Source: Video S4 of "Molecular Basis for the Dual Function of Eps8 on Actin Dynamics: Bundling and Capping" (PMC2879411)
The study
Eps8 can both cap the barbed ends of actin filaments and bundle filaments. The authors use biochemistry, electron microscopy, point mutants and C. elegans genetics to ask which parts of the protein serve each activity and what each activity is used for.

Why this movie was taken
It is one of a set of cell-free motility assays that differ only in the capping protein or Eps8 fragment added. Polystyrene beads, 2 µm in diameter and coated with N-WASP, are placed in a medium of purified proteins (F-actin, ADF, profilin, Arp2/3 complex). Here the added protein is GST-fused Eps8(648–821) carrying two point mutations (L757A, K759A) designed to disrupt bundling (Eps8-Δbund). There are no cells. Single-panel phase contrast, 20× objective, no fluorescent marker; contrast comes from the beads and from dense material. Beads were incubated at least 30 min before recording. The video is said to cover 20 min; the methods give one image every 30 s, which does not fit the file's 89 frames, so the frame interval is uncertain. No clock or scale bar is visible.

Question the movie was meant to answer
What do N-WASP-coated beads and the material around them do over time when this mutant is the added Eps8 protein?

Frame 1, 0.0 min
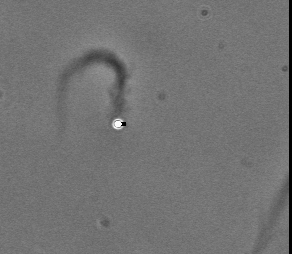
This is a minimal, cell-free version of the machinery that pushes a membrane or a pathogen forward. N-WASP on the bead activates Arp2/3, which branches new filaments off existing ones at the surface. Profilin delivers ATP-actin to their barbed ends, and ADF takes old filaments apart, recycling subunits. From other reconstitutions, a barbed-end capper is also needed: it keeps growing filaments short and confines monomer use to the bead, so the network stays dense, breaks symmetry and pushes. Eps8-Δbund is the added Eps8 protein, so the test is whether it can still fill that capping role with bundling impaired.

The system has already broken symmetry during the incubation. A single actin comet extends from one side of the bead, and its hooked shape probably records a curved path, with the newest actin at the bead and the oldest at the far tip. The tail fades toward that tip, as expected if ADF is dismantling aged filaments, though the tail leaving the focal plane could look the same. A second tail-like band at the field's edge suggests another bead has also made a comet. One frame cannot show whether this bead is still being propelled; that needs displacement with new tail behind it.

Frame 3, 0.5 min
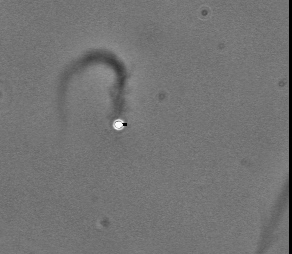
The bead is at most creeping. It ends a small fraction of its own diameter farther from its tail, while the specks fixed nearby keep their places. That direction fits new branched actin assembling at the N-WASP surface and pushing against the older network, but the step is too small to separate propulsion from the bead and tail wobbling together. A loose particle elsewhere drifts much farther in the same time, so the bead is probably restrained by its attached tail.

The arch of the comet keeps its shape, as expected of a cross-linked network, while its oldest limb shifts slightly inward and its tip looks a little fainter. ADF-driven disassembly could cause that, as could flexing or a focus change. The network is densest at the bend and thinner and more ragged next to the bead. Either recent assembly has been sparser, or young network starts thin and goes on gaining actin after the bead has left it; tilt could also contribute.

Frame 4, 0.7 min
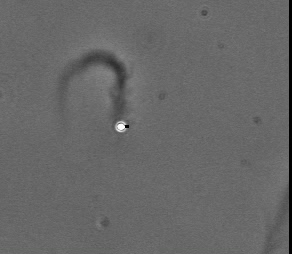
The bead is probably being propelled. It has moved again, by roughly a quarter of its apparent width including the halo, while the arch of its comet and the fixed specks hold their places. This second step away from the tail makes simple wobble of bead and tail together less likely. The step is several times larger than either before it, but the loose particle also jumps and the illumination drops at the same moment, so the frames may be unevenly spaced and this need not be a real spurt. The thin network behind the bead still reaches it, which fits Arp2/3 branching at the N-WASP surface adding filaments that push against an anchored older network. The new actin itself is too faint to confirm.

The bead's step angles away from the inside of the hook, so it is not continuing the earlier curve. The pushing filaments may now be distributed differently around its rear, though one step could also be sideways jitter.

The oldest limb is fainter and can be followed less far toward its tip, consistent with ADF-driven disassembly, although defocus remains possible. The band at the field's edge has shifted sideways, so that second tail, if it is one, is less firmly held than this comet.

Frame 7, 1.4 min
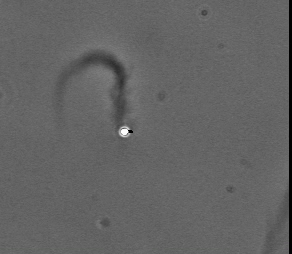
The bead is being pushed by continuing actin assembly. It advances in roughly the same direction at each step, about half its apparent diameter in all, while the arch of its comet stays put. That persistence argues against jitter. A loose particle drifts along a different course, so flow alone does not explain the motion either.

The comet has lengthened behind the bead, and dense network now fills space that was faint or empty before. Arp2/3 branching at the N-WASP surface is probably supplying this actin, with the older network acting as the anchor. The straight limb well behind the bead has also become a little denser although it was laid down earlier, so some actin is probably being added away from the surface. The medium containing Eps8-Δbund therefore supports propulsion, which fits retained capping, though only the companion assays can show that the mutant provides it.

The oldest limb has swung outward again, so its inward shift was probably flexing. Its tip has not recovered and is, if anything, fainter, so flexing alone does not explain the loss and ADF disassembly remains a candidate.

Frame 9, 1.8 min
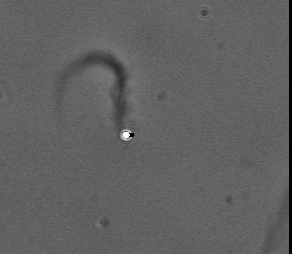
Actin assembly keeps driving the bead forward at an even pace. It advances by about a third of its diameter in two similar steps, on the same heading, away from an arch that stays in place. A loose particle nearby moves first one way and then another, as expected of diffusion, so the bead's steady course again points to a directed push.

The comet still reaches the bead, so new network is probably forming as the bead moves off. That last stretch is narrow and lies toward one side of the bead's rear, with only faint material on the other. Filaments may be pushing unevenly, which in other reconstitutions makes growing networks curve toward their sparser side (PMC6417862), but no new curve has appeared, and the bead's bright halo could hide thin actin.

The oldest limb looks paler, though its visible length is about the same. The limb has been losing contrast since the start while fixed specks have not, so slow ADF-driven thinning is the likelier reading, although the limb alone could be tilting.

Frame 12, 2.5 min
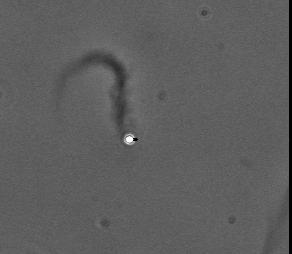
Actin assembly is still pushing the bead at an even pace. It advances by about half its diameter in steps of similar size, while the arch of its comet stays in place. Behind it, the narrow end of the comet lengthens slightly and stays joined to one side of the bead's rear, with only faint network on the other. The bead's path now slants clearly away from the axis of the straight limb. Lopsided pushing by N-WASP/Arp2/3-nucleated filaments could probably steer it this way, though the halo hides the actual contact.

The loose particle now drifts steadily in a broadly similar direction, so it no longer looks purely diffusive and my earlier argument against flow is weaker. The better evidence for propulsion is the bead's constant pace, which did not follow the particle's earlier reversals, and the network extending behind it.

The oldest limb can be followed less far toward its tip. This continues its steady loss of contrast, again as ADF-driven disassembly would produce, though tilt of that limb alone remains possible.

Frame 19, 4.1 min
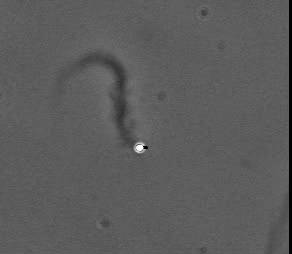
Actin assembly continues to propel the bead at roughly its earlier pace, about one bead diameter over the interval. The comet lengthens with it: network fills space the bead has vacated and stays joined to its rear, while the arch and fixed specks hold their places. A loose particle wanders erratically, ending up displaced sideways opposite to the bead, which restores the argument against flow.

The newest stretch of comet now bends away from the straight limb, opposite to the old hook, so the turn missing earlier is recorded in the network. Filaments nucleated by N-WASP/Arp2/3 are probably pushing unevenly across the rear, although a local tether could also steer the bead. The faint material on the other side of the rear has been left behind as a small tuft on the comet's flank, on the inside of this turn. It is probably off-axis actin the bead has shed, and losing it there could have helped the bead turn.

The oldest limb fades further and its visible end retreats toward the arch, while the bead and fixed specks stay sharp. This makes ADF-driven disassembly more likely than general defocus, though that limb could still be tilting. Growth at the bead alongside loss at the old end would fit actin turnover, but recycling of those subunits is not visible.

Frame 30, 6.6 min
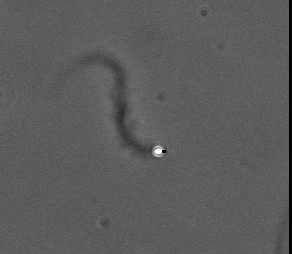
Actin assembly at the N-WASP surface keeps propelling the bead, which travels about one and a half diameters at nearly its earlier pace. The sustained speed suggests that monomer supply and capping are still adequate. The heading swings round early in the interval and then stays fairly straight, nearly at right angles to the middle limb. The comet records this turn as a second bend, making an S. Its newest stretch has become denser and now meets the bead almost squarely from behind, so the one-sided contact I described earlier has not lasted. Pushing is probably more balanced now that the bead runs straight.

Loss at the old end has persisted and spread: the oldest limb is barely visible, and the arch, once the densest part, is now paler than the middle limb. Meanwhile the younger, lower part of the middle limb has grown denser although the bead left it minutes ago. Filaments there are probably still elongating before ADF loss takes over, as incomplete capping would allow. The arch has not moved, so fading in order of age strengthens the case for ADF-driven disassembly over flexing. A gradual tilt out of focus remains possible.

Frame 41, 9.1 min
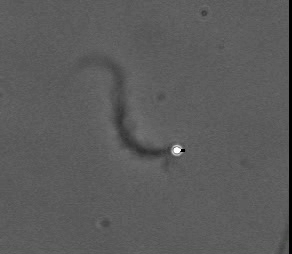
Actin assembly still propels the bead at the pace of the previous interval, about one and a half diameters, in even steps. Its heading bends only gently, toward the inside of the second curve, and dense network now fills the path it has vacated. The actin closest behind the bead is paler, partly because the halo obscures it. The second bend has darkened by about a third since the bead moved beyond it, so the network is also probably still gaining filament mass away from the N-WASP surface.

A faint tuft, about one bead diameter long, appears beside the bead late in the interval, then stays behind as the bead moves on, apparently attached to the comet's flank, on the side opposite the smaller one left earlier. It may be actin that N-WASP/Arp2/3 nucleated off-axis and the bead shed. Its abrupt appearance also fits floating material caught on the network. The bead shows no sharp turn or slowing.

The arch is paler again and the fading has reached the upper middle limb, leaving the younger bend darkest. With the arch almost in place and fixed specks still sharp, progressive ADF-driven disassembly is probable, though tilt is not excluded.

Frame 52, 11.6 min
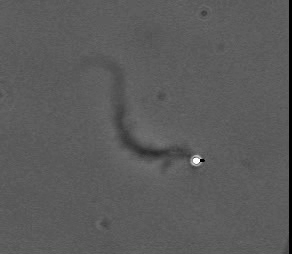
Actin assembly keeps pushing the bead at about its earlier pace or slightly faster, nearly two diameters in fairly even steps, but its heading reverses curvature. After a nearly straight start, the bead veers away from the inside of the second curve, and the newest comet follows with a slight third bend. That network meets the bead's rear mainly on the outside of the new turn, so uneven pushing by N-WASP/Arp2/3-nucleated filaments is again a plausible cause.

The stretch made in this interval is thinner and paler than the second bend, with a lighter centre between two faint strands even beyond the halo. The bead may be building a sparser or partly hollow network, though tilt could mimic this. Propulsion has not slowed.

The tuft stays on the comet's flank, confirming attachment but not origin. Fading deepens in the arch and upper middle limb, as expected of ADF-driven disassembly, while the younger second bend stays densest.

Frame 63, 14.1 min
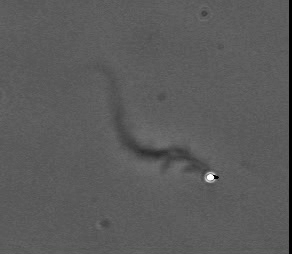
Actin assembly keeps propelling the bead, nearly two diameters in fairly even steps. Its heading first eases outward a little, then bends progressively toward the inside of the third bend. The comet narrows to a slanting strand that still reaches the bead's rear.

A second conspicuous tuft emerges beside the bead early on and is then left on the comet's flank, on the same side as the first. This repetition makes chance-caught debris less likely and favours actin made at the N-WASP surface and shed off-axis. The stronger turn follows its appearance and is toward its side. Losing pushing network on the inner side could help turn the bead, though that is a guess. The pale gap between two strands persists farther back, supporting a locally split network.

The arch fades further and its visible end retreats. The upper limb also swings sideways late on, while the younger second bend and fixed specks hold. ADF-driven thinning has probably softened or released the old network, so anchorage now depends more on younger actin.

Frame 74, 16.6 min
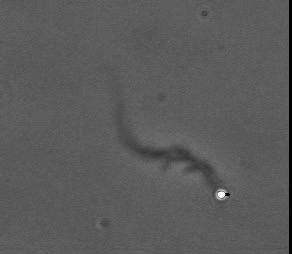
Actin assembly still propels the bead at an unchanged pace, a little under two diameters. Its heading wavers, first swinging slightly outward and then back, but the sustained turn of the previous interval has eased. New comet fills the vacated path as a broad, fairly straight strand that meets the bead's rear almost squarely, so N-WASP/Arp2/3-nucleated filaments are probably pushing more evenly. No further tuft appears. The two conspicuous ones stay on the flank, the first growing paler, so shedding looks occasional rather than necessary for motion.

The third bend now looks as dense as the second, mainly because the second bend has itself begun to fade and the third has filled in slightly. When it was the same age the second bend was clearly denser, so the third still looks like a sparser stretch. Faint paired edges remain close behind the bead.

The arch is almost gone, and the upper middle limb is paler and shifts sideways again. Fixed specks stay put, so ADF-driven thinning that leaves the old end looser remains the likeliest reading. Growth has continued throughout this loss.

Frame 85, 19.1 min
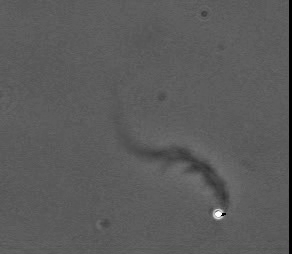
Actin assembly keeps propelling the bead at an unchanged pace, a little under two diameters, while its heading swings steadily to the inside of the third bend. The turn that had eased has therefore resumed. As the bead swings, the comet comes to meet its rear mainly on the outer side. This is the third time off-centre contact has accompanied a turn, which strengthens the case for uneven pushing by N-WASP/Arp2/3-nucleated filaments, though the lopsided contact could also result from the turn. No new tuft accompanies this one, so shedding is not needed for turning.

The newest stretch is broad and dense with ragged edges, so assembly shows no sign of running down. Fading deepens in the second bend, formerly the densest, and the upper middle limb is barely visible. The first tuft is nearly gone while the younger second one persists. This age-ordered loss fits ADF-driven disassembly better than tilt. Visible loss at the old end roughly matches growth at the bead, as expected near steady turnover. With Eps8-Δbund as the added Eps8 protein, propulsion has been sustained throughout.

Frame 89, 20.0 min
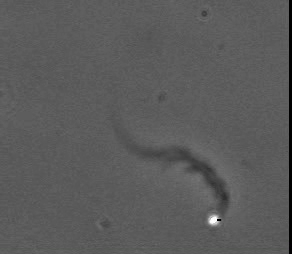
Actin assembly is still propelling the bead when the recording ends: it moves about two-thirds of a diameter in fairly even steps, close to its earlier pace, and keeps turning toward the inside of the third bend. The newest comet curls after it and meets its rear on the outer side, so uneven pushing by N-WASP/Arp2/3-nucleated filaments remains the likeliest cause of the turn. This last link is paler than the dense network just behind it. The bead's rings blur while a fixed speck stays sharp, so the bead may be shifting in depth, and that could explain the paleness.

At the old end, the remaining upper limb fades, its visible tip retreats and it drifts slightly sideways, again consistent with ADF-driven disassembly loosening old network.

Bundling-impaired Eps8 is therefore compatible with sustained motility. In the companion assays, beads without any capper, or with either capping-defective mutant, stay put among long actin cables, whereas gelsolin or wild-type Eps8 lets them move with a comet. Capping retained by this mutant is thus the likeliest reason the bead moves, with full bundling dispensable here, although no movie measures either activity directly.

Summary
N-WASP on the bead activates Arp2/3, which branches actin at the surface. The growing network pushes the bead forward and trails behind as a comet. Profilin is expected to feed barbed ends, a capper to keep filaments short, and ADF to dismantle old actin.

The bead had already broken symmetry by 0.0 min, with a hooked comet. After a very small early displacement it was clearly advancing by 1.4 min, then travelled on at a nearly even pace without stalling, roughly 13 apparent bead widths in all (halo included, so probably more true diameters). It turned away from the old hook by 6.6 min, making an S, then reversed curvature around 11.6 min and was still turning that way at 20.0 min.

Each stretch of comet first gained density for several minutes after the bead left it, then faded. Fading began in the oldest limb from the start, moved through the arch (nearly gone by 16.6 min) and was clear in the second bend by 16.6 min. Fixed specks kept their contrast, so ADF-driven disassembly is probable. Visible comet length stayed roughly constant, suggesting that growth and loss were near balance, as in other ADF-containing networks (PMC6417862).

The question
With Eps8-Δbund added, the bead moves persistently, leaving one continuous, curving actin comet that grows at the bead, thickens for a while and disappears from its old end. Comparing 0.0, 6.6, 14.1 and 20.0 min shows this clearly: the bead keeps advancing, new network fills its path, and fixed specks stay put.

The companion movies supply the controls. Without a capper, or with the Δcap or ΔcapΔbund mutant, the bead stays put among long actin cables; with gelsolin or wild-type Eps8 it moves with a comet. Together they support retained capping as the reason this bead moves, with full bundling dispensable. Each condition is one bead, and neither activity is measured directly. A second comet-like band drifts out of view without a visible bead. Absolute speed, and speed comparison between movies, is unreliable because the frame intervals are uncertain.

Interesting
1. The comet keeps gaining actin after the bead leaves. Total darkness across it rises by roughly a quarter between about 2 and 6 min (nominal) after the bead passes, at constant width, then falls. The gelsolin comet only fades over comparable distances behind its bead. Perhaps Eps8-Δbund caps less tightly, leaving some barbed ends growing inside the tail; gelsolin binds barbed ends more tightly than Eps8 (PMC4506460). I am confident of the change, much less of the cause, since phase contrast is not a direct measure of actin. Pulses of labelled actin and a range of Eps8 doses would test it.

2. The bead turns both ways, and off-centre comet contact repeatedly accompanies turning. Uneven pushing may steer it, with balance restored on straighter runs (6.6 and 16.6 min); in patterned networks, unequal density does bend growth toward the sparser side (PMC6417862). I am moderately confident of the association, but contact could result from turning. Imaging N-WASP, Arp2/3 and actin around the rear would show whether asymmetry comes first.

3. The bead sheds actin tufts: a faint one on one flank by 4.1 min and two clearer ones on the other (by 9.1 and 14.1 min). After each, the bead turned or turned more toward the tuft's side, so losing network there may help steer it, but three events are few and the last turn had no tuft. Weak bundling is not an obvious cause, because the wild-type Eps8 comet is at least as ragged, while the gelsolin comet is smooth. Attachment is fairly sure, the origin uncertain. Labelled actin and tuft counts over many beads with each capper would test this.

